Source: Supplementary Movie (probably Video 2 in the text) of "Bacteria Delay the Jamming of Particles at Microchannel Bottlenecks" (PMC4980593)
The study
The authors push suspensions of 2.3 µm polystyrene latex particles, Escherichia coli (strain CIP 54.127, rods of 1 to 2.5 µm), or both through a microfluidic filter, while recording pressure and flow and imaging by fluorescence microscopy.

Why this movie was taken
The colours fit the mixed suspension (E. coli at 5*10^6 CFU/mL plus particles, each at volume fraction 10^-5, in 154 mM NaCl), at a constant 20 µL/min (0.170 m/s). The device has 20 parallel channels, 5 µm wide and about 20 µm deep, separated by pillars. Green is SYTO 9, staining bacterial nucleic acid. The other merged channel, described as a non-fluorescent yellow channel showing particles, is probably what appears red here, along with the device edges. Single view; the wide space above the channels is presumably the upstream side, but flow direction is not labelled. No clock or scale bar; frame interval not stated.

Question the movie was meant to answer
When bacteria and particles flow together through the filter, does material collect, where, in what form, and how does it change over time?

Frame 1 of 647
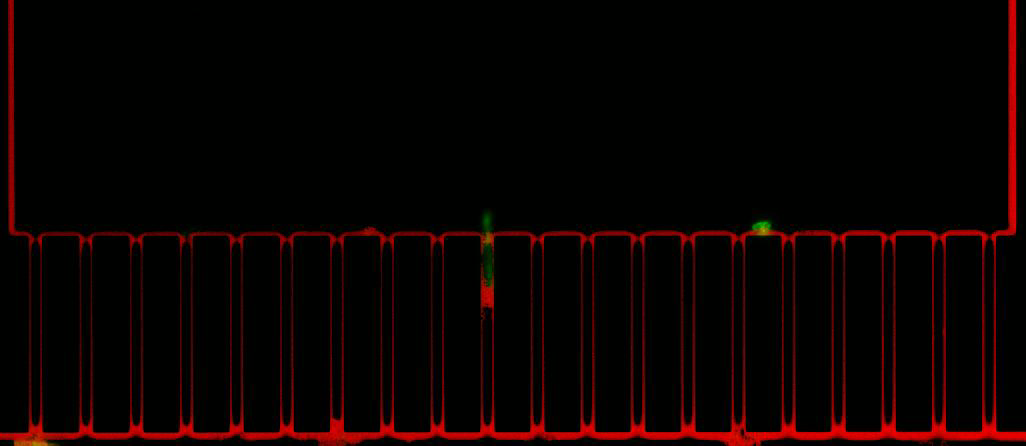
This filter confronts E. coli and 2.3 µm latex particles with 20 channels, the narrow gaps between the broad pillars, each 5 µm wide. A single cell or bead fits through, so capture requires sticking to a wall, arching of several bodies across an entrance, or arrival as a clump. At 154 mM NaCl, electrostatic repulsion is screened to about a nanometre, which generally lets cells and beads approach surfaces closely enough to adhere; bacterial surface polymers may then help hold them together. The experiment asks whether the mixture builds deposits, and whether bacteria alter their form.

Capture has already begun, but at few sites. Near the middle of the row, one channel holds a plug with particle-channel signal deeper inside and SYTO 9-stained bacteria behind it, extending out of the entrance into the presumed upstream space. That order suggests beads lodged first and bacteria collected on them, though a mixed clump could have arrived whole. Another bacteria-rich clump sits on a pillar's front face, and a few deposits lie at the far ends of channels. Most entrances, including those in the close-up, look open. Freely flowing cells are not resolved, probably because they move too fast, and SYTO 9 would not reveal any polymer matrix.

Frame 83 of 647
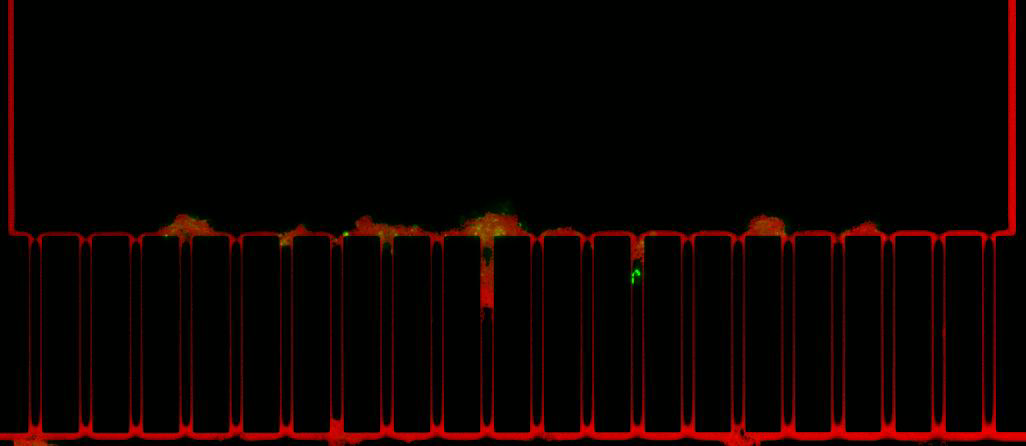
The filter passes from a quiet phase into rapid capture of both bodies. Early on, the old plug and pillar clump keep their outlines while SYTO 9 roughly halves in the clump, probably by bleaching rather than cell loss. Capture starts abruptly between frames 51 and 53, and by frame 57 beads and brightly stained E. coli have lodged at several sites, suggesting that fresh suspension reached the filter then. Mixed heaps grow outward over the plugged channel, around other entrances and on pillar faces, while far-end deposits barely change, which supports the wide space being upstream.

Beads and cells enter the bacterial part of the old plug, leaving a bead-poor pocket, so that material was probably loose and permeable, still drawing flow. Such fast, scattered build-up indicates delivery and sticking, with captured bodies offering new attachment sites, rather than bacterial division. In one channel, bright cells now lie deeper than the beads at its mouth, perhaps having slipped through gaps or been dislodged inward. Many entrances still look open.

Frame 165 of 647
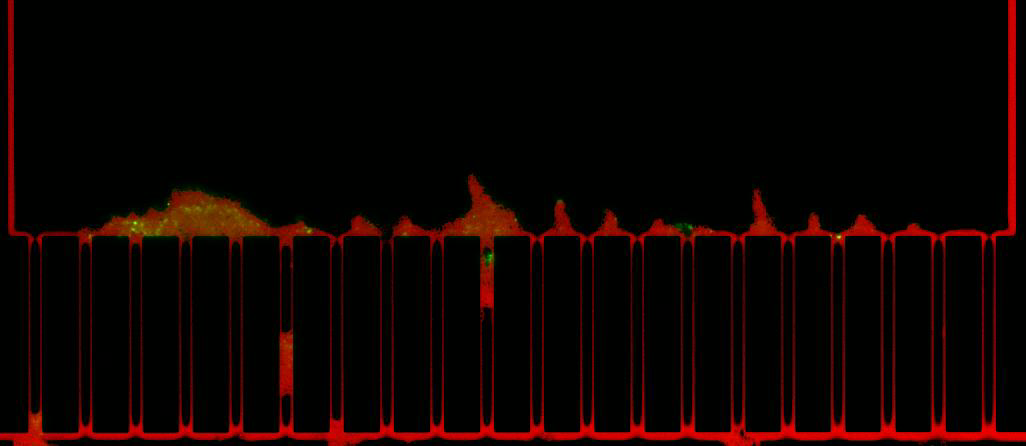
Capture now splits into two patterns, set by whether the neighbouring channels still flow. One mixed heap thickens, then spreads sideways over about three entrances and merges with a smaller deposit. Bright E. coli appear in it in batches; the later rim is richer in beads. Elsewhere, bead-rich spikes grow upstream from the middles of pillar faces. These are probably stagnation points, where beads stick and each tip intercepts more, while flow into open channels trims the flanks; colloids at high salt form such dendrites elsewhere (PMC12369462).

Attachment is reversible: a deposit bridging one entrance splits into two spikes, and a pillar mound narrows. The entrance plug with bright cells at its inner end disappears, leaving only transient remnants deeper inside, which favours inward dislodgement. Other internal plugs also lodge and vanish. One persists and lengthens upstream, then stops growing, perhaps because its covered mouth cuts off supply. Capture also reaches the outlet side: a mixed plug builds at the first channel's far end between about frames 99 and 117, growing back into the channel.

SYTO 9-stained cells fill the old plug's bead-poor pocket, so bacteria probably still percolate through its heap, or were displaced from it.

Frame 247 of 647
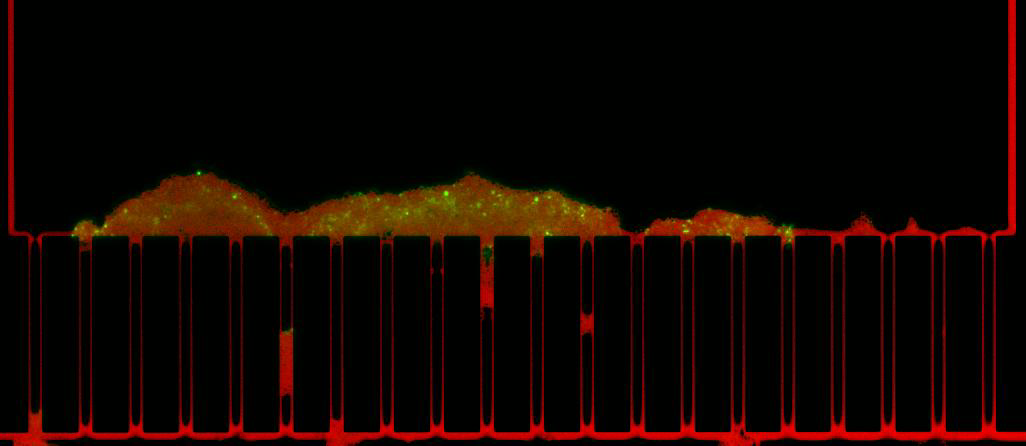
The separate deposits now fuse into two large mixed filter cakes that, with the small deposit beside them, cover about 14 of the 20 entrances. Brightly stained E. coli and beads first close a neighbouring mouth, bridging two spikes into a low dome. More mouths then fill, and by about frame 211 the dome joins the old plug's heap; its flank meets the left heap over the channel with the long internal plug. Bacteria speckle these infills, while the heap's bead-rich tip barely advances and is buried from its flanks.

This supports the earlier idea that inflow trims spikes: once a mouth clogs, material can settle there. At constant flow, remaining channels should receive more suspension, promoting further clogging. A separate cake, called the third because the left heap and dome are still distinct mounds, duly forms after frame 220 as the tall spike nearby collapses, probably under increased drag. The left heap still thickens, so it is probably permeable. The cake stays thin over the channel with the long internal plug, consistent with weak inflow.

Capture remains reversible: two of the newer internal plugs vanish while another persists.

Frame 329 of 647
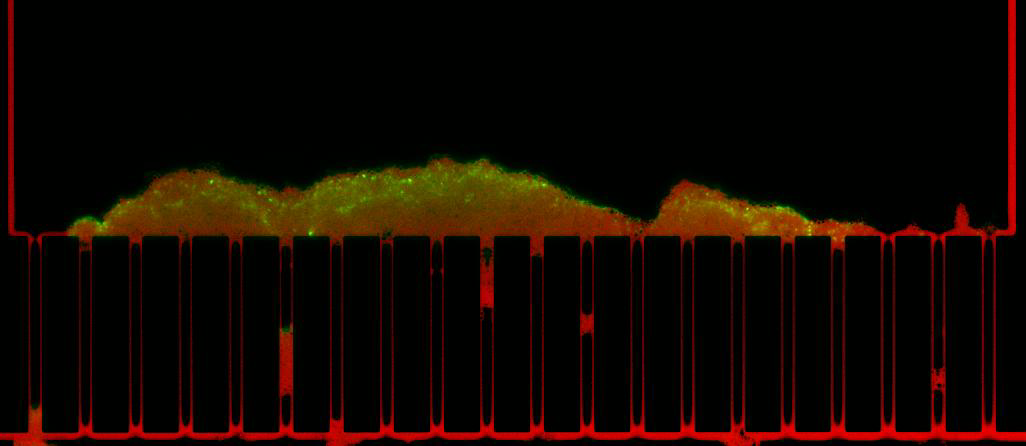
The clogging front now advances into the remaining open channels, while the left heap's crest almost stops rising, probably because its resistance diverts flow elsewhere. The valley beside it still fills and the central dome thickens, so the old cake has not sealed. SYTO 9 signal spreads through the dome's upper part and weakens near the pillars; newer bacteria above bleached older ones, or bacterial loss from the base, could explain this.

The third cake closes entrances stepwise. A bacteria-rich clump at its edge clears first, then a mixed bridge covers that mouth by frame 288. The next pillar's spike lengthens, bends toward the cake by frame 315, and is gone by frame 329, when deposit covers the adjoining mouth. The bend suggests a cohesive but deformable aggregate yielding to drag.

Between the two large cakes, an entrance fills near frame 269 and clears by about frame 280. A second mixed batch bridges it between frames 303 and 305; its bright cells fade or leave, but an open mesh of beads still spans the mouth at frame 329. The notch therefore has a loose floor, probably kept thin and porous by strong inflow. A loose bead plug lodges deep in another channel and persists.

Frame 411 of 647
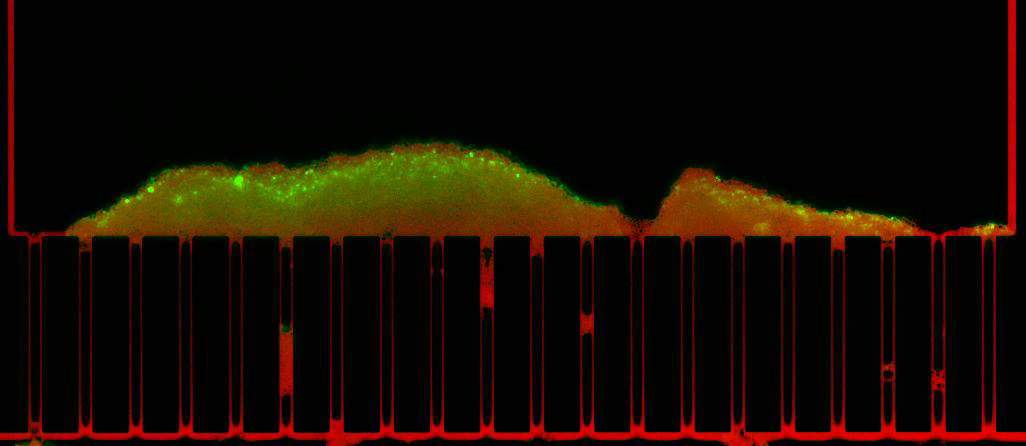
The filter is approaching full coverage, while its largest cake now gains bacteria inside as well as thickness. Between frames 384 and 411, SYTO 9 brightens well below the left cake's bead-rich rim, and cells concentrate in the filling valley. In the left heap's core it rises by more than a quarter, faster than the height. E. coli probably percolate between the larger beads and lodge deeper, though stain redistribution or out-of-focus cells could contribute. The third cake's core barely brightens, which argues against a simple exposure change. This weakens the earlier fresh-over-bleached layering idea as the sole explanation.

The third cake engulfs a neighbouring spike and covers another mouth between frames 383 and 387, after a mixed plug had lodged inside that channel. The last spike shrinks and disappears as a bacteria-rich deposit covers the end entrance. Only the first channel and one near the far end still look largely uncovered. The bead mesh over the notch still spans its mouth but loosens near frame 411, a sign that inflow there is still strong. The first channel's far-end plug detaches between frames 383 and 387, probably because redirected flow increased its shear.

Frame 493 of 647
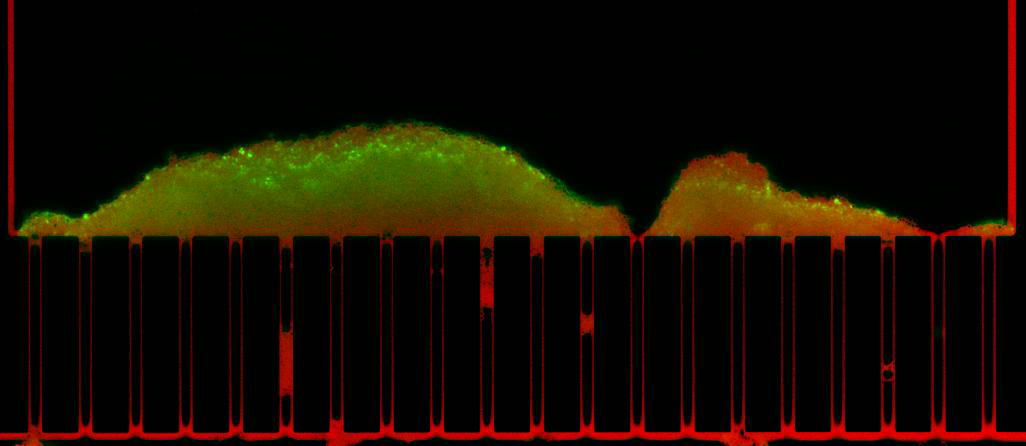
The filter now funnels its flow toward two clear mouths, one of them newly reopened. A bacteria-rich mixed deposit, preceded by a thin bead layer, covers the first channel between frames 451 and 461, then hardly thickens, probably because inflow there falls once it is covered. Just afterwards, between frames 461 and 463, the loosened bead mesh spanning the notch is swept out and its mouth clears, consistent with diverted flow overcoming a weak bridge. The plug inside the other open channel shrinks, partly rebuilds and is gone by frame 493, so capture inside the fast channels still reverses.

The left cake rounds as its valley rises by about two fifths and its crest by about a fifth, mostly before frame 471, so it still passes liquid. Bright E. coli form a band just beneath the bead-rich rim, and this band moves outward as the cake grows. Cells probably slip through the coarse outer beads and lodge a short way in, while deeper ones bleach; the base gains little SYTO 9. The third cake builds a steep bead-rich crest, probably fed by suspension converging on the notch.

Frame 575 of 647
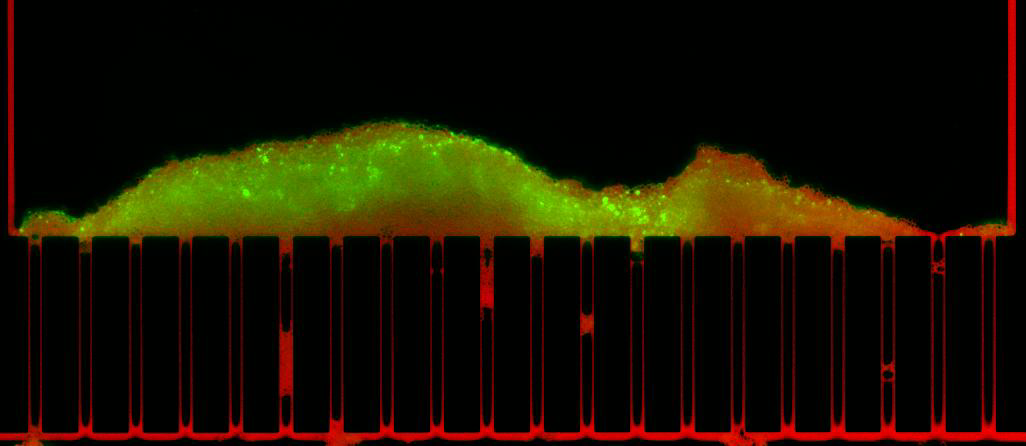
The filter loses one of its two remaining clear mouths, and its two large cakes become one. At first SYTO 9 fades in the left cake, suggesting few new cells arrive, while beads extend the third cake's crest into a spike. A thin mixed deposit crosses the notch's mouth near frame 531 and beads remain lodged there, probably weakening the inflow that kept it clear.

Between frames 569 and 571, E. coli and beads abruptly fill the notch, and a mixed plug enters its channel. The spike collapses at the same step, but its beads cannot explain so bacteria-rich a fill, so a fresh batch of cells probably arrived. The left cake also compacts slightly: captured beads and cells shift toward the pillars, the upper ones most, and the crest drops by a few percent. Closing the notch at constant flow would raise pressure across the cake, which could cause this.

From frame 571 SYTO 9 brightens in both cakes, by about 40% in their cores by frame 575, with new bright clumps deep in the left one. So slight a compaction cannot account for it. Diverted flow probably drove cells between beads, again arguing against a sealed cake, although dye arriving with the batch could also restain older cells. The far-end mouth still looks uncovered, although a small plug now lodges inside its channel.

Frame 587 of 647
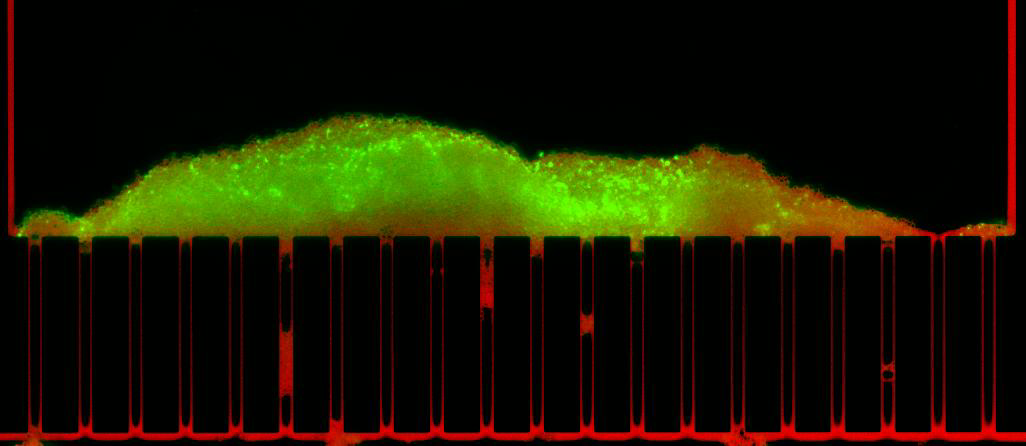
The cake is levelling itself. Material settles fastest in the dip over the newly closed notch, probably because thinner deposit offers less resistance and draws more suspension. The dip rises steadily, somewhat more slowly toward the end, until it nearly reaches the third cake's crest, which grows much less. The left cake gains a little height as its crest broadens.

SYTO 9 strengthens well below the dip's thin bead-rich rim, so fresh E. coli probably penetrate between the beads while the surface advances. It also keeps rising in the older cores, by about a fifth in the third cake and nearly half in the dome, then begins to level off. Cells therefore probably still enter the whole cake, unless dye is restaining those already held. A distinctive bright clump stays at about the same height above the pillars as material builds over it, so the brief compaction has stopped. The rapid rise points to delivery and capture rather than division.

The small plug inside the far-end open channel disappears between frames 581 and 583, while deeper plugs in covered channels stay put. Inflow at that last clear mouth is probably still strong enough to dislodge weakly held beads.

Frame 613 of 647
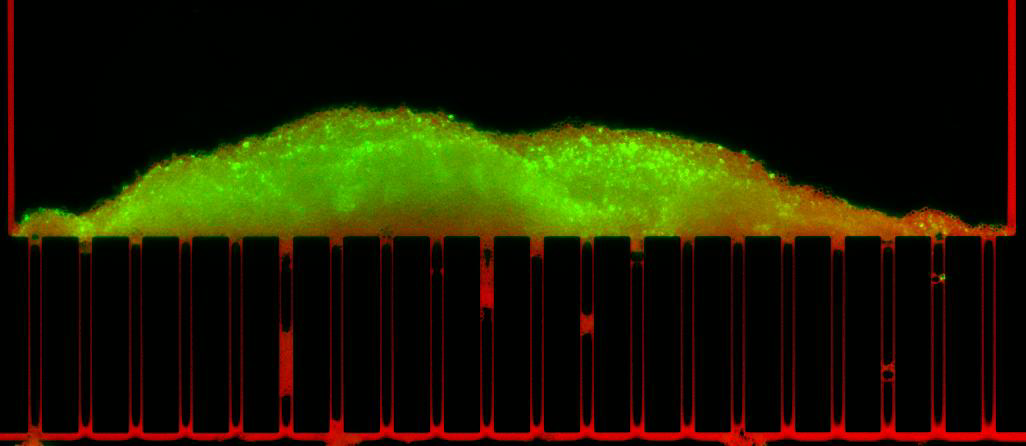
The filter now loses its last clear mouth, so all 20 entrances carry deposit and the imposed flow must pass through the cake. A small bead plug lodges inside the far-end channel by frame 596 and, unlike its predecessor, holds. Between frames 609 and 613 a mixed mound of beads and SYTO 9-stained E. coli bridges the mouth, and a bright bacterial spot appears at the plug. The plug probably weakened the inflow that had kept the entrance clear. The neighbouring end deposit thins at the same moment, so some of the mound may have slid in from it.

Over the former notch, capture overshoots levelling: the dip becomes a dome taller than the third cake's old crest, while the left crest gains little. Bright cells keep concentrating just beneath the dome's advancing bead-rich rim, while the interior below dims, probably through bleaching as fewer fresh cells reach that depth. Bright features near the pillars hold their height, again arguing against marked compression.

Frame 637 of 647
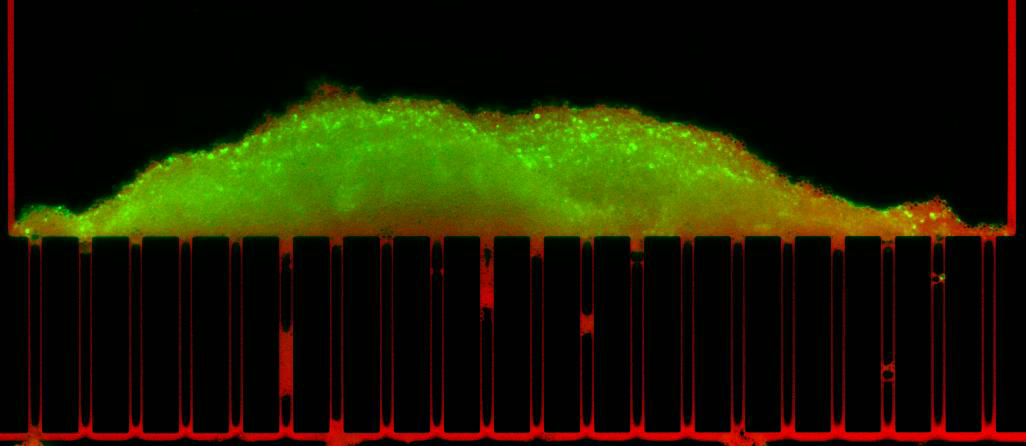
With every entrance covered, the filter now works as a permeable cake that thickens most where it is lower. The dome over the former notch and the dip beside it rise steadily, nearly reaching the left cake's broad shoulder, while that shoulder gains about half as much. Thinner deposit probably still passes more flow and so receives more suspension. The dome almost stops growing after about frame 633.

Bright E. coli clumps inside the dome hold their height as fresh beads and cells bury them. The bright band therefore moves outward by new arrivals, while captured clumps stay put, without obvious compression. SYTO 9 fades in the dome's interior, and the newest rim is bead-rich with few bright cells; bleaching without renewal probably explains the fading. After frame 633 the fading spreads to the cores of all parts of the cake, together with the slower growth, suggesting that fewer fresh cells arrive.

Between frames 635 and 637, ragged bead-rich caps appear on the left crest and on the far-end mound together, suggesting a batch of clumped beads arrived. The mound still bridges its mouth, and the main internal plugs hold, perhaps because no fast open channel remains.

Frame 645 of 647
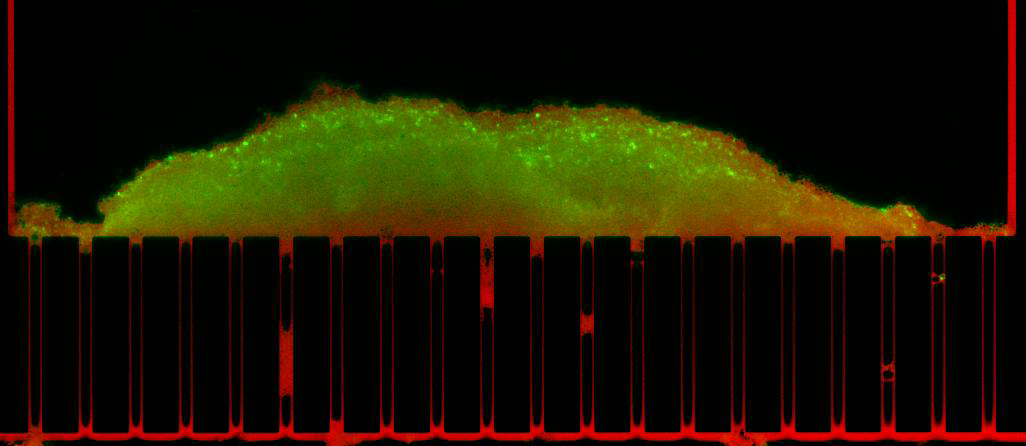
The cake gives way at its thin ends while its centre stops growing. Between frames 637 and 639, the mound over the far-end mouth loses most of its body. The left cake's bacteria-rich toe over the second entrance follows between frames 639 and 641, cut back to a steep face. Thin bead-rich deposit lies over both places by frame 645, so full coverage was fragile and thin bridges partly failed. As the far-end mound fails, captured cells in the left cake rise very slightly, most near the top, as if a partly elastic cake relaxed when pressure fell. The left toe failed one step later, so a flow disturbance is as likely a cause there as simple overload. The lost material probably went into or through the channels, though its passage is not resolved.

Both crests hold their height and the ragged bead cap persists, suggesting that flow was diverted from the centre or that supply fell. SYTO 9 drops by about a quarter in the interior while rim clumps stay comparatively bright. Without loss of volume, bleaching with little renewal is likelier than loss of bacteria, although lower illumination could contribute. The main internal plugs stay put.

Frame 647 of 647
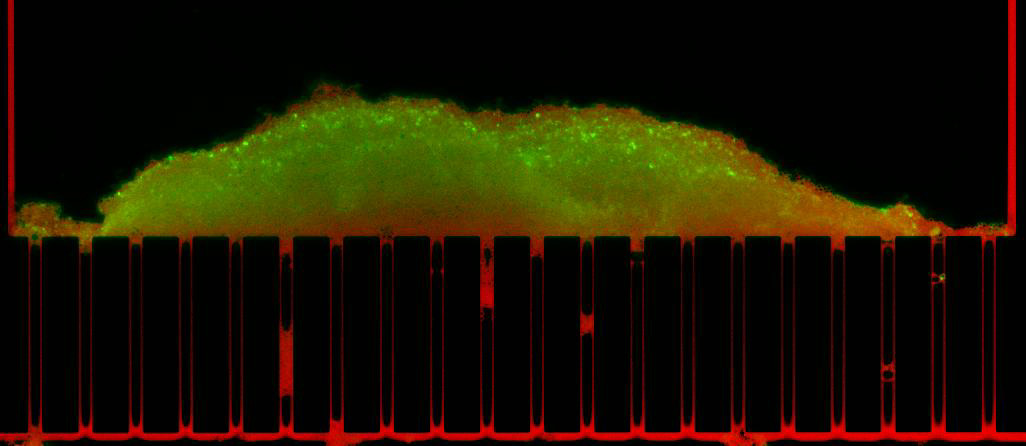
The mixed cake is holding its structure: crests, eroded ends, bead cap and main internal plugs stay where they were. The one change in mass is at the far-end mouth, where a small mixed clump with a bright bacterial spot adds to the thin deposit, so that entrance is starting to be covered again. The deposit over the second entrance neither visibly rebuilds nor fails further. With no growth of the crests, little new material seems to be lodging elsewhere, though two frames are too few to show that supply has stopped or that the cake is stable.

SYTO 9 dims slightly again, in the interior and in many rim clumps, while the bead signal and the cells' positions barely change. Bleaching without fresh cells, or slightly weaker excitation, therefore fits better than bacteria leaving.

The movie ends with E. coli and beads held in one broad, uneven cake. It was built mostly by batchwise delivery, adhesion and bridging, then partly cut back at its thin margins; division is not needed to explain it.

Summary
This filter captures E. coli and latex beads by adhesion and bridging, although single bodies fit its channels. At frame 1 one channel is plugged and most mouths look open. From about frame 53, beads and SYTO 9-stained cells lodge as mixed heaps and bead-rich spikes. By frame 247 these have fused into two large cakes over about 14 of 20 entrances. Closing each mouth probably diverts suspension to the others, so clogging spreads sideways while crests slow.

The notch between the cakes is bridged by a loose bead mesh from frame 305, but reopens between frames 461 and 463, leaving two clear mouths. It fills abruptly between frames 569 and 571, joining the cakes; the last mouth is bridged between frames 609 and 613. Thinner regions then thicken fastest, probably because they resist flow least. Capture stays partly reversible: spikes collapse, some internal plugs vanish, and both thin ends are cut back in quick succession between frames 637 and 641. From about frame 640 to frame 647 the crests hold and SYTO 9 dims. The frame interval is unknown, so no rates can be given.

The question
Material does collect, mainly as a mixed, uneven cake on the presumed upstream pillar faces and over the entrances, with a few bead-rich plugs inside channels. It begins as separate heaps and spikes (frame 83), merges (247), funnels flow toward the last openings (493), covers all entrances (613), then partly erodes at its ends (637 to 647). The movie answers where, in what form and in what sequence clearly, provided the colour assignments hold. It answers why only partly: it has no bacteria-only or bead-only comparison, pressure trace or time scale, so it cannot show that bacteria change the deposit's form, and permeability, pressure and flow diversion are inferred.

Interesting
First, bright E. coli repeatedly concentrate just beneath the bead-rich rim (frames 493 and 613), and SYTO 9 also rises deep inside both cakes, by about 40% within frames 567 to 575, while the left crest drops slightly. New bright clumps appear inside the left cake, so cells may percolate between beads and lodge there. I am moderately confident; restaining by dye in the feed or out-of-focus light could contribute. Adding a pulse of bacteria expressing a second fluorescent protein, imaged confocally, would test this.

Second, the cake deforms only slightly. When the notch closes it compacts by a few percent (frames 569 to 571), upper layers most; captured clumps then hold their height while deposit buries them, and they rise very slightly as an end bridge fails (637 to 639). A spike also bends before disappearing (about frames 315 to 329). The aggregate may be stiff but partly elastic, perhaps bound by bacterial polymers. The compaction is secure, the rebound is near the measuring limit, the binding is a guess. Matrix stains, enzymes and adhesin or curli mutants, under stepped flow with a pressure trace, could test it.

Third, SYTO 9 dims without loss of volume in the cake's centre, first in the new dome (frames 587 to 633), then throughout the cake's interior from frame 633. The late start coincides with the dome's growth stopping, so bleaching with little renewal is likely, but dye loss, weaker excitation or altered cells are possible. Varying light exposure, with viability staining and a stable fluorescent protein, would separate these.

